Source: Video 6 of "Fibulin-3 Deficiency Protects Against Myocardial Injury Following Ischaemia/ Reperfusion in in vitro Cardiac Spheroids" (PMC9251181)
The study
The authors make 3D cardiac spheroids in hanging drops from heart cells of 1 to 5-day-old wild type or fibulin-3 knockout mice, change the oxygen level to mimic a heart attack, and compare contraction, cell death and gene expression.

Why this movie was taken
It is one of a set recording control and I/R spheroids of both genotypes. This one is a fibulin-3 knockout spheroid after I/R (5% O2 for 24 h, 0% O2 for 20 h, 5% O2 for 17 h). It is a screen recording of the IonOptix edge-detection software: greyscale transmitted-light video of one spheroid (dark, rounded) above, red and green traces with vertical guide lines below, and controls around. There is no fluorescent marker. The paper does not explain the trace colours; they probably belong to left and right edge detection. The on-screen countdown runs from 947.6 to 922.5 s remaining of 1000 s, about 25 s. No scale bar.

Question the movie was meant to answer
What is the contractile activity, if any, of a fibulin-3 knockout spheroid after I/R?

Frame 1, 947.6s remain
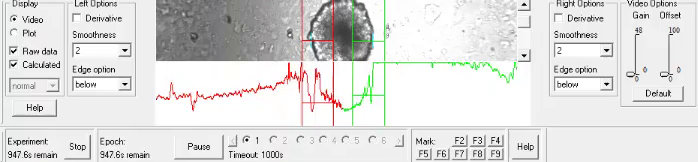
This cardiac spheroid is a ball of neonatal mouse heart cells, typically cardiomyocytes mixed with fibroblasts and endothelial cells, held together by junctions and self-made matrix. In healthy heart tissue, an action potential opens L-type calcium channels, the sarcoplasmic reticulum releases more calcium, and the myofilaments shorten. Gap junctions spread the impulse so that the ball twitches as a unit. Here the cells lack fibulin-3, a secreted matrix glycoprotein that in the mouse heart comes from cardiac fibroblasts (PMC10495317), and have been through low oxygen, anoxia and reoxygenation. In other heart models, anoxia depletes ATP, and returning oxygen brings calcium overload and oxidative damage that can silence or kill myocytes. The recording asks whether enough coupled, excitable myocytes remain to move the spheroid's edge.

At this moment the spheroid is still a cohesive, rounded body with a distinct, slightly bumpy border, so the insult has not broken it apart. Its dark centre may simply be the thickest part blocking transmitted light, and cannot be read as a necrotic core. Small bodies lie around it, possibly shed cells or debris. The trace appears to be a brightness profile across the spheroid, dipping at its dark border, so its peaks are not beats. A single frame cannot show contraction; only repeated, reversible movement of the border or of the cells inside it would.

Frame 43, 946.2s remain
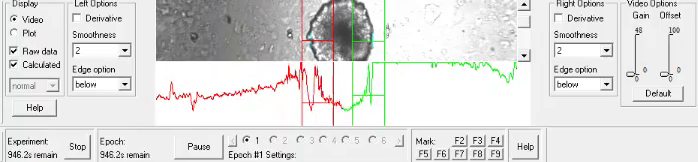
The spheroid stays at rest for more than a second, then shifts abruptly, most likely the first sign of a beat. Its border and the brightness profile hold steady until about 946.4 s. By 946.2 s the dip marking the left border has moved slightly outward, the profile of the opposite flank has changed, and the cell texture inside has rearranged. The loose bodies next to it stay put, which argues against stage drift.

A change this fast, within about 0.2 s, fits myofilament shortening after a calcium rise better than slow cell migration or swelling. If so, some knockout myocytes kept or regained excitability and enough ATP after I/R, and at least a group of them pulls together. The two flanks do not move alike: the left one swings outward while the opposite one slides along its own outline. Part of the ball may therefore be shortening and bulging or twisting the rest, instead of the whole border drawing in. Relaxation and a second, similar shift would be needed to confirm beating.

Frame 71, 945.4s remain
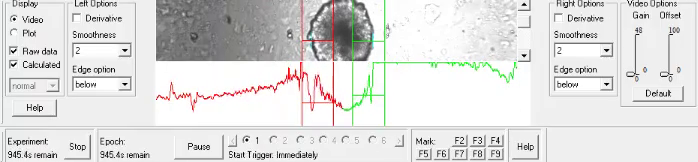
The spheroid now relaxes, which strengthens the reading of the earlier jolt as a beat. Its left border keeps its outward position until about 945.9 s, then the dip marking it moves back inward over about half a second, and the bright peak just inside it sinks and smooths out step by step. The loose bodies nearby stay put, so the cells themselves are probably moving, although the displacement is very small, about 2% of the ball's width at most.

A quick shift, a brief hold and a slower return is the usual shape of a cardiac twitch. The likely sequence is that the sarcoplasmic reticulum pump SERCA and the sodium-calcium exchanger clear calcium, cross-bridges let go, and stretched matrix and neighbouring cells recoil the ball. Slow relaxation could reflect I/R damage to ATP supply or calcium handling, but immature myocytes, which have less developed reticulum, also relax slowly, and one event cannot separate these. No second beat starts here, so rhythm is still unknown.

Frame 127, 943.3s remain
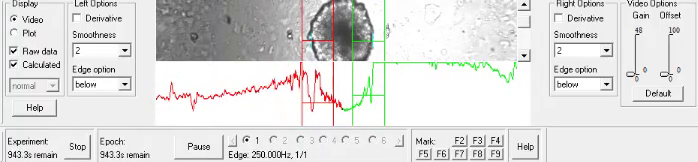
The spheroid finishes settling and then rests, with no second beat in the 3 s since the jolt. Most of the recoil was already over, but the upper part of its left border still creeps inward by a small amount until about 944 s, probably slow elastic recoil of matrix and passive cells or the last of the calcium removal. After that the border dip and the inner peaks hold their place and shape, with only flicker, until 943.3 s.

If the earlier shift was a beat, this is a long diastole: calcium is probably back near resting levels, cross-bridges are mostly detached, and the myocytes are waiting for the next trigger. In cultures of fetal or neonatal mouse ventricular myocytes, baseline rates ran from about 0.2 to 2 beats per second (PMC9541716), so a gap this long suggests a slow or irregular trigger, or small beats too weak to move the measured borders. I/R damage, the missing fibulin-3, or cool recording conditions could each slow firing, and this movie alone cannot separate them. A single event still does not establish rhythmic contraction.

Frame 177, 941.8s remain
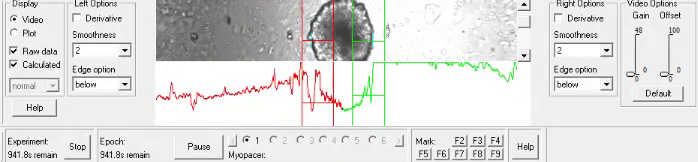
The spheroid stays at rest, stretching the quiet interval after the possible beat to about 4.5 s. Its border, the dip marking that border and the inner brightness peaks hold their place and shape. What changes lies outside the ball: a narrow peak sharpens in the medium and a dip deepens at the loose body beside it. Both fit particles drifting slowly and steadily past the border, and neither reports myocyte shortening.

If the earlier jolt was a twitch, the myocytes are probably still electrically quiet, or firing too weakly or too locally to move this border. Continued stillness makes regular beating at around one per second unlikely in the part being tracked, but fits rare, irregular beats or an isolated movement.

Any later beat need not be spontaneous. The software now names a Myopacer, a field stimulator, but shows no settings, so this frame cannot tell whether the cells are being paced.

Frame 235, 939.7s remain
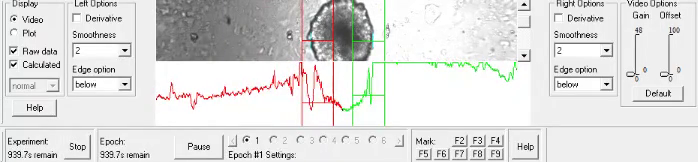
The knockout spheroid moves abruptly a second time, which makes it much more likely that the first jolt was a beat. The cells hold still until about 939.8 s. By 939.7 s the dip marking the left border has moved slightly outward, the brightness peak just inside it has become taller and narrower, and the opposite flank's profile has changed too. Debris on the far side of the ball does not move, so stage drift is unlikely.

The same fast change in the same direction suggests that the same group of myocytes has fired again, with calcium release driving cross-bridges to shorten. As in the first event, the left flank swings outward while the opposite flank slides along its own outline, so the ball rocks or twists and does not simply draw in. This fits a pull carried across the ball by gap junctions or matrix, although a local contraction could also tug the whole ball.

The gap is about 6.5 s, or roughly nine beats per minute if it repeats, so an isolated movement is now less likely. A slow spontaneous pacemaker is probable, since field pacing is usually set faster, but two events cannot establish regularity.

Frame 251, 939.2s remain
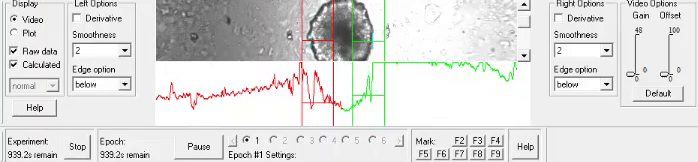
The knockout spheroid passes the peak of its second beat and is already well into relaxation by 939.2 s. The left border reaches its furthest outward position near 939.5 to 939.4 s, and by 939.2 s has come roughly half way back. The brightness peak just inside it is tallest near 939.5 s, briefly splits into spikes that may be flicker, then sinks. The narrow peak on the opposite flank rises and falls at about the same time, but that flank's outline has not yet slid back, so its recoil trails.

The myocytes have probably stopped gaining tension as SERCA and the sodium-calcium exchanger outpace calcium release, letting cross-bridges detach. Similar onset on both flanks favours coupled shortening, although one contracting region tugging the whole ball would look similar; the later return of the opposite flank could be a later-relaxing region or slack matrix.

Two events with a fast onset and slower decline make drift or swelling unlikely. Without a border length trace or a wild-type comparison, this slow decline cannot be assigned to fibulin-3 loss or I/R damage.

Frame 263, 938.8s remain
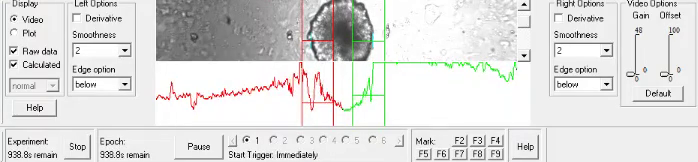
The knockout spheroid continues relaxing from its second beat, and most of the visible recoil of its left border is over by about 938.9 s, roughly a second after onset. The brightness peak just inside that border breaks into a lower, jagged top between 939.2 and 939.1 s, while the border dip completes most of its return inward. The opposite flank now follows, sliding roughly half way back along its outline by 938.8 s. Debris beyond that flank does not move, so the cells rather than the stage are moving.

This return followed by a slowing matches the first event, as expected if cytosolic calcium is falling, fewer cross-bridges stay attached, and stretched matrix and neighbouring cells pull the tissue back. The later return of the opposite flank suggests that the two sides do not relax quite in step, or are held by matrix of different stiffness. Recovery after both beats suggests the active myocytes still have enough ATP to detach cross-bridges and remove calcium, without obvious contracture. Whether relaxation is complete remains uncertain because the displacement is so small.

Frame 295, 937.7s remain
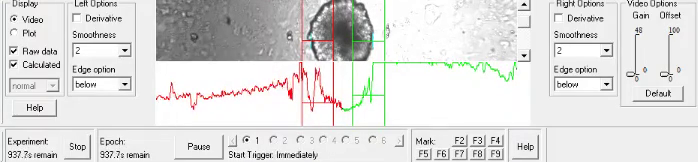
The knockout spheroid finishes relaxing from its second beat and returns to rest. Between 938.8 and about 938.6 s the brightness peak just inside its left border regains a twin-spiked top, while the border dip stays put. The upper part of the left border and the opposite flank still creep back slightly over the next second; the change is little more than flicker by 937.7 s.

The main recoil took about a second from onset, with a small tail lasting another second, as after the first event. That similarity suggests the same myocytes completed a similar cycle, with calcium removed and cross-bridges released before slower tissue elasticity restored positions. The resting width of the ball is unchanged, although both flanks now sit very slightly to one side of where they were, as if the ball had shifted without shortening. Recovery therefore argues against sustained contracture in the moving region, though silent myocytes elsewhere could be damaged.

No third beat follows within about 2 s of the second, again making steady beating near once a second unlikely. A third event near 933.3 s would support a slow, regular trigger.

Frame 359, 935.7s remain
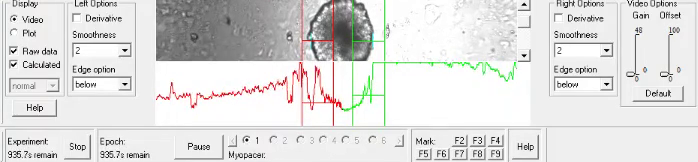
The knockout spheroid stays at rest, about 4 s after its second beat began. The dip marking its left border, the twin-spiked peak just inside it and the profile of the opposite flank all hold their place and shape. Only a dip in the medium outside the ball changes, deepening and broadening slightly while the border stays still. It probably comes from a drifting particle or loose body and does not report myocyte shortening.

The earlier beats each took more than a second to settle, so another of similar size would have shown here. The myocytes that move this border are therefore probably in diastole, with low calcium and few attached cross-bridges, waiting for a slow pacemaker cell to reach threshold. Weaker or local firing elsewhere in the ball could go undetected. The lack of creeping shortening also suggests that resting tension is steady, without developing contracture. This pause still fits a 6.5 s rhythm, but does not yet test it.

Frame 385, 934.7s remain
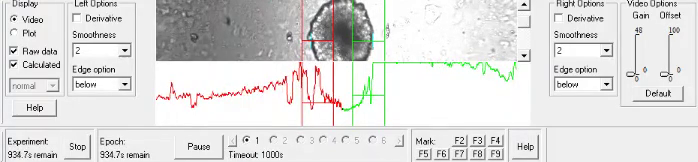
The knockout spheroid remains at rest, now about 5 s after its second beat began. The dip marking its left border, the twin-spiked peak just inside it and the opposite flank's profile all hold their place, with only flicker.

The myocytes that move this border have probably stayed relaxed, with no shared action potential strong enough to shift the tissue. If the rhythm is spontaneous, some cells may be drifting slowly toward threshold through pacemaker currents and small calcium leaks from the reticulum, but this is a guess, since neither voltage nor calcium is recorded. In other heart preparations, calcium overload after reoxygenation can trigger extra beats soon after a normal one. None is visible here, though weak or local firing could be missed. The pause is still shorter than the first interval, so it neither supports nor weakens a 6.5 s rhythm; the next second or two is the test.

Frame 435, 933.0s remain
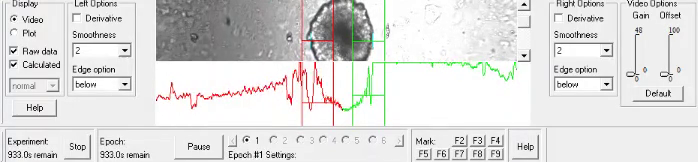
The knockout spheroid beats a third time, and the prediction of a slow, regular rhythm holds. The cells stay at rest until about 933.3 s. By 933.0 s the dip marking the left border has moved slightly outward, the peak just inside it has become taller and narrower, and the opposite flank has gained a tall, narrow peak. The loose body beside the ball does not jump with it, so this is tissue movement.

The same pattern has now appeared three times, with the left flank swinging outward and the opposite flank sliding along its outline. The same myocytes therefore probably fire each time, with calcium release and cross-bridge pulling moving the tissue along a similar path. The second interval is about 6.6 s, very close to the first at 6.5 s, giving roughly nine beats per minute. Such even spacing favours one slow pacemaker group, but two intervals are few, an overloaded reticulum can also release calcium periodically, and slow field pacing cannot be excluded because no settings are shown. Some excitable, contractile myocytes therefore very probably survive I/R without fibulin-3, but how much function was lost needs the control spheroids.

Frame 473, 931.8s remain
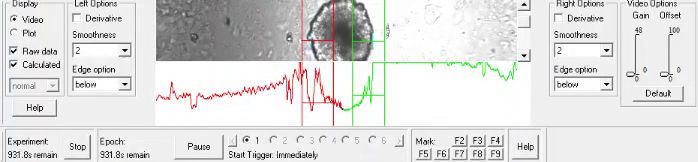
The knockout spheroid relaxes from its third beat and most of its recoil is complete within about 1 to 1.2 s of onset. The bright peak just inside its left border stays tall until 932.8 s, sinks by 932.5 s and regains its resting twin-spiked top by 932.2 s. Meanwhile the border dip moves inward and the tall peak on the opposite flank drops. The opposite flank's outline slides back a few tenths of a second after the left border does, and the upper left border is still creeping inward at 931.8 s.

The active myocytes are probably clearing calcium and releasing cross-bridges, with recoil of one region perhaps carrying the other. The small trailing movement suggests that passive, stretched tissue takes longer to recover than the muscle takes to let go. The main recoil is no slower than after the first two beats, and the border moved about as far, so the moving cells show no sign of fatigue or developing contracture over these cycles. If the rhythm holds, the next beat is due near 926.7 s.

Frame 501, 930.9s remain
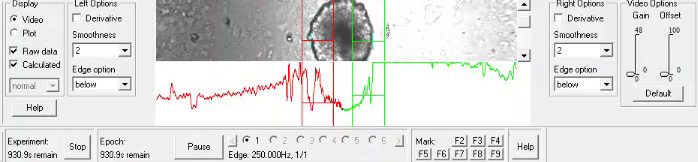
The knockout spheroid rests after its third beat, with no new shortening about 2.3 s after onset. The dip marking its left border, the twin-spiked peak just inside it and the opposite flank's profile hold to 930.9 s, apart from flicker and the last small creep of recoil. The active myocytes are therefore probably in diastole again, with no extra beat soon after the last one and no creeping rise in resting tension large enough to shift the border.

The one clear change lies outside the ball, where the narrow central peak in the profile of the loose body beside it grows from about 931.5 s. This body has been sliding slowly and steadily alongside the ball since the recording began, through beats and rests alike, and its bright centre is now reaching the line along which the profile is read. It is probably carried by slow flow or settling in the medium, and tells nothing about myocyte shortening. The 926.7 s prediction remains untested.

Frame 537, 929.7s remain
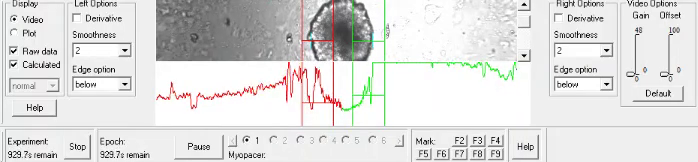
The knockout spheroid remains at rest, now about 3.5 s after its third beat began. The dip marking its left border, the twin-spiked peak just inside it and the opposite flank's profile all hold to 929.7 s. The myocytes that move this border have therefore probably stayed in diastole, with calcium low and few cross-bridges attached. No extra beat or creeping shortening is visible, and the distance between the two flanks is the same as before the beats began, although weak or local firing could be missed.

The loose body beside the ball keeps changing in the profile: its central peak reaches the top of the plot by about 930.7 s and the dips flanking it deepen a little. It is still drifting past at the same slow rate while the border stands still, so it is not being pulled by the tissue.

This pause is still shorter than the earlier intervals, so the beat predicted near 926.7 s remains untested.

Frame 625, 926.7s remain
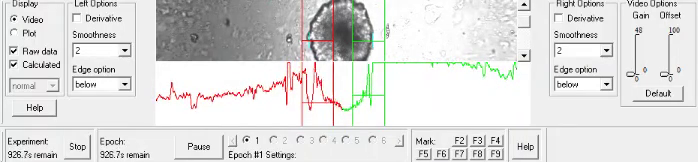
The knockout spheroid beats a fourth time, on schedule. The cells rest until about 926.8 s; by 926.7 s the dip marking the left border has moved slightly outward, the twin-spiked peak just inside it has become one tall, narrow spike with a lower shoulder, and the opposite flank has gained a tall, narrow peak. The loose body's profile barely changes at this onset, so the stage is not drifting and the beat does not visibly tug that body.

The third interval is about 6.4 s, against 6.5 and 6.6 s for the first two, giving roughly nine beats per minute. A correctly predicted beat makes one slow, stable trigger more likely than sporadic firing, probably a pacemaker group whose impulse reaches the same myocytes each time. Periodic calcium release from an overloaded reticulum, or slow field pacing, would look similar. Repeated excitation and shortening therefore persist after I/R without fibulin-3, though the displacement is too small, and uncalibrated, to measure contractile strength.

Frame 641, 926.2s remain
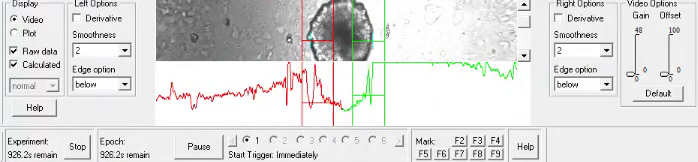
The knockout spheroid holds its fourth contraction for roughly 0.4 s and is relaxing by 926.2 s. The dip marking its left border stays in its outward position, and the tall spike just inside it persists, until about 926.3 s, while the lower shoulder beside that spike only flickers. By 926.2 s the spike is lower and the left border has already come about half way back. The opposite flank's outline has hardly begun to return, as in the second beat.

A fast onset followed by a brief plateau suggests that cytosolic calcium and attached cross-bridges stayed near their maximum for a few tenths of a second before calcium removal began to win. In the third beat the inner peak also stayed tall for a few tenths of a second before sinking, so the active myocytes probably follow a similar time course each cycle. Such a plateau, and the trailing opposite flank, could also arise if separate regions shorten slightly out of step, which border tracking at one level cannot resolve.

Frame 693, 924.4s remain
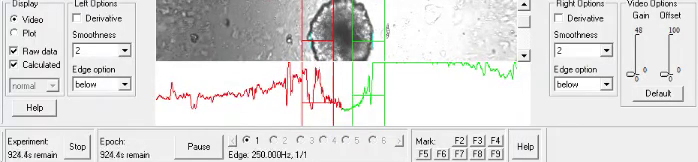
The knockout spheroid completes its recoil from the fourth beat and returns to rest. By 925.9 s the dip marking the left border has moved inward and deepened, and the single tall spike just inside it has dropped to a jagged top. The resting twin-spiked top is back by about 925.6 s. The upper part of the left border creeps in a little further until about 924.6 s, and all then hold to 924.4 s.

Most of the visible recoil takes only about 0.4 s, after a contraction held for several tenths of a second, and a small slow tail follows over another one to two seconds, as after the other beats. The active myocytes have probably cleared enough calcium for cross-bridges to detach, letting stretched matrix and neighbouring cells restore their positions, the last part slowly. Four recoveries to the same resting width argue against cumulative contracture in the moving region, but say little about silent cells.

At the present rhythm a fifth beat is due near 920 to 921 s, after the recording ends, so continued rest is expected.

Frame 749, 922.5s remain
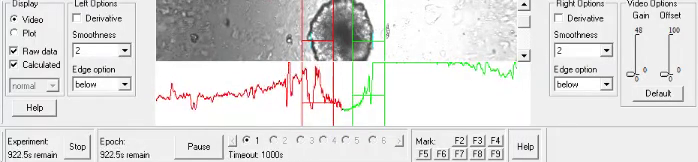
The knockout spheroid rests through the end of the recording, more than 4 s after its fourth beat began, as expected for its rhythm. The dip marking its left border, the twin-spiked peak just inside it and the opposite flank's profile hold with only flicker. The active myocytes have therefore probably stayed in diastole, with low calcium and few attached cross-bridges, and no extra beat or creeping contracture is visible: the ball is as wide at rest now as at the start.

This fibulin-3 knockout spheroid thus very probably contracts after I/R, with four small, slow, evenly spaced beats in about 25 s, each followed by recovery and each moving the border about as far as the last. Some myocytes have kept or regained excitability, calcium cycling and ATP, and the movement reaches both flanks. Small displacement does not mean weak pull, because stiff matrix, many non-muscle cells or a contracting region away from the tracked border could make a normal twitch look small. Whether the trigger is intrinsic or paced, and whether the slow rate reflects I/R, the missing protein or recording conditions, needs the pacing settings and matched control spheroids.

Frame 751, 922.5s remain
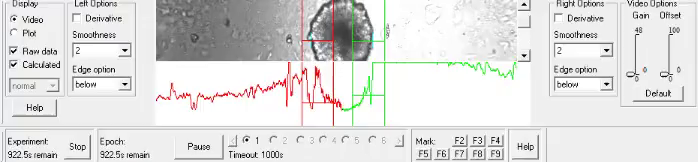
The knockout spheroid shows no change here: the clock still reads 922.5 s, and the border dip, the inner twin-spiked peak and the opposite flank's profile are the same as before. This is effectively the same moment of rest, so it adds no diastolic time and cannot test whether a fifth beat would follow near 920 to 921 s. The safe conclusion is that some myocytes in this spheroid very probably still contract and relax repeatedly after I/R without fibulin-3.

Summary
Cardiac spheroids contract when myocytes fire, raise cytosolic calcium and shorten their myofilaments. Gap junctions and matrix can carry that pull across the ball, and calcium removal then lets cross-bridges detach and the tissue recoil. That chain is known from other heart preparations; this unlabelled movie shows only tissue movement.

This fibulin-3 knockout spheroid, still cohesive after I/R, made four brief movements, starting near 946.3, 939.8, 933.2 and 926.8 s remaining. Each time, the left border swung outward by up to about 2% of the ball's width within 0.1 to 0.2 s, while the opposite flank slid along its own outline. The border stayed out for 0.2 to 0.4 s, was half way back 0.5 to 0.75 s after onset, and then settled through a small tail lasting one to two seconds more. The intervals were 6.5, 6.6 and 6.4 s, about nine beats per minute, and the excursion was nearly equal each time. Fast onset, slower recovery and repetition make these very probably beats. An unchanged resting width shows no developing contracture in the moving region.

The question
Answered for this spheroid as to presence and rate: it very probably contracts after I/R. The 939.7 s frame shows the shifted border and reshaped flank profiles, while 934.7, 929.7 and 922.5 s show rest. Onsets at 946.2, 933.0 and 926.7 s repeat the pattern, so some myocytes very probably remain excitable and contractile.

In the study's companion recordings, measured the same way, a control wild type spheroid beats about 60 times a minute and a control knockout spheroid about 95 times, while a wild type spheroid after I/R shows no beat in about 26 s. The injured knockout spheroid thus still beats, but about ten times more slowly than the uninjured one. These are single, different spheroids, so they suggest retained activity and a slowed rate without proving that fibulin-3 loss caused either.

Contractile strength cannot be judged without a scale, length trace or force measurement. Pacing settings are not shown, so the rhythm may be spontaneous or stimulated, though the different rates of the companion spheroids make one common pacing rate unlikely.

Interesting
The beats are evenly spaced, with intervals within 0.2 s of one another. One slow pacemaker group, periodic calcium release or slow pacing could explain this. I am confident of the spacing, but not of its cause. Fetal and neonatal mouse ventricular cultures have been recorded at 0.2 to 2 beats per second (PMC9541716), so this rate lies just below that range. Record longer with pacing off, image calcium and voltage, and compare pacemaker-current block with ryanodine-receptor block.

The left border moves outward while the opposite flank slides the other way along its outline, so the ball rocks or twists. Shortening may be centred off to one side, or below the level in view. The direction is sure, the explanation a guess. Map whole-spheroid displacement from several views, then stain for troponin and connexin 43.

The left border returns 0.1 to 0.4 s before the opposite flank, and a small tail follows each recoil. This could reflect regions relaxing out of step, slow elastic recovery of a matrix lacking fibulin-3, or slow calcium removal; in rat and other heart cells, calcium leak from the reticulum can give a two-phase calcium decay (PMC4785612 describes such decay). Confidence is low, because the video is compressed and movement is not tension. Record calcium and motion together at high frame rate in both genotypes, with and without I/R, at matched pacing and temperature.

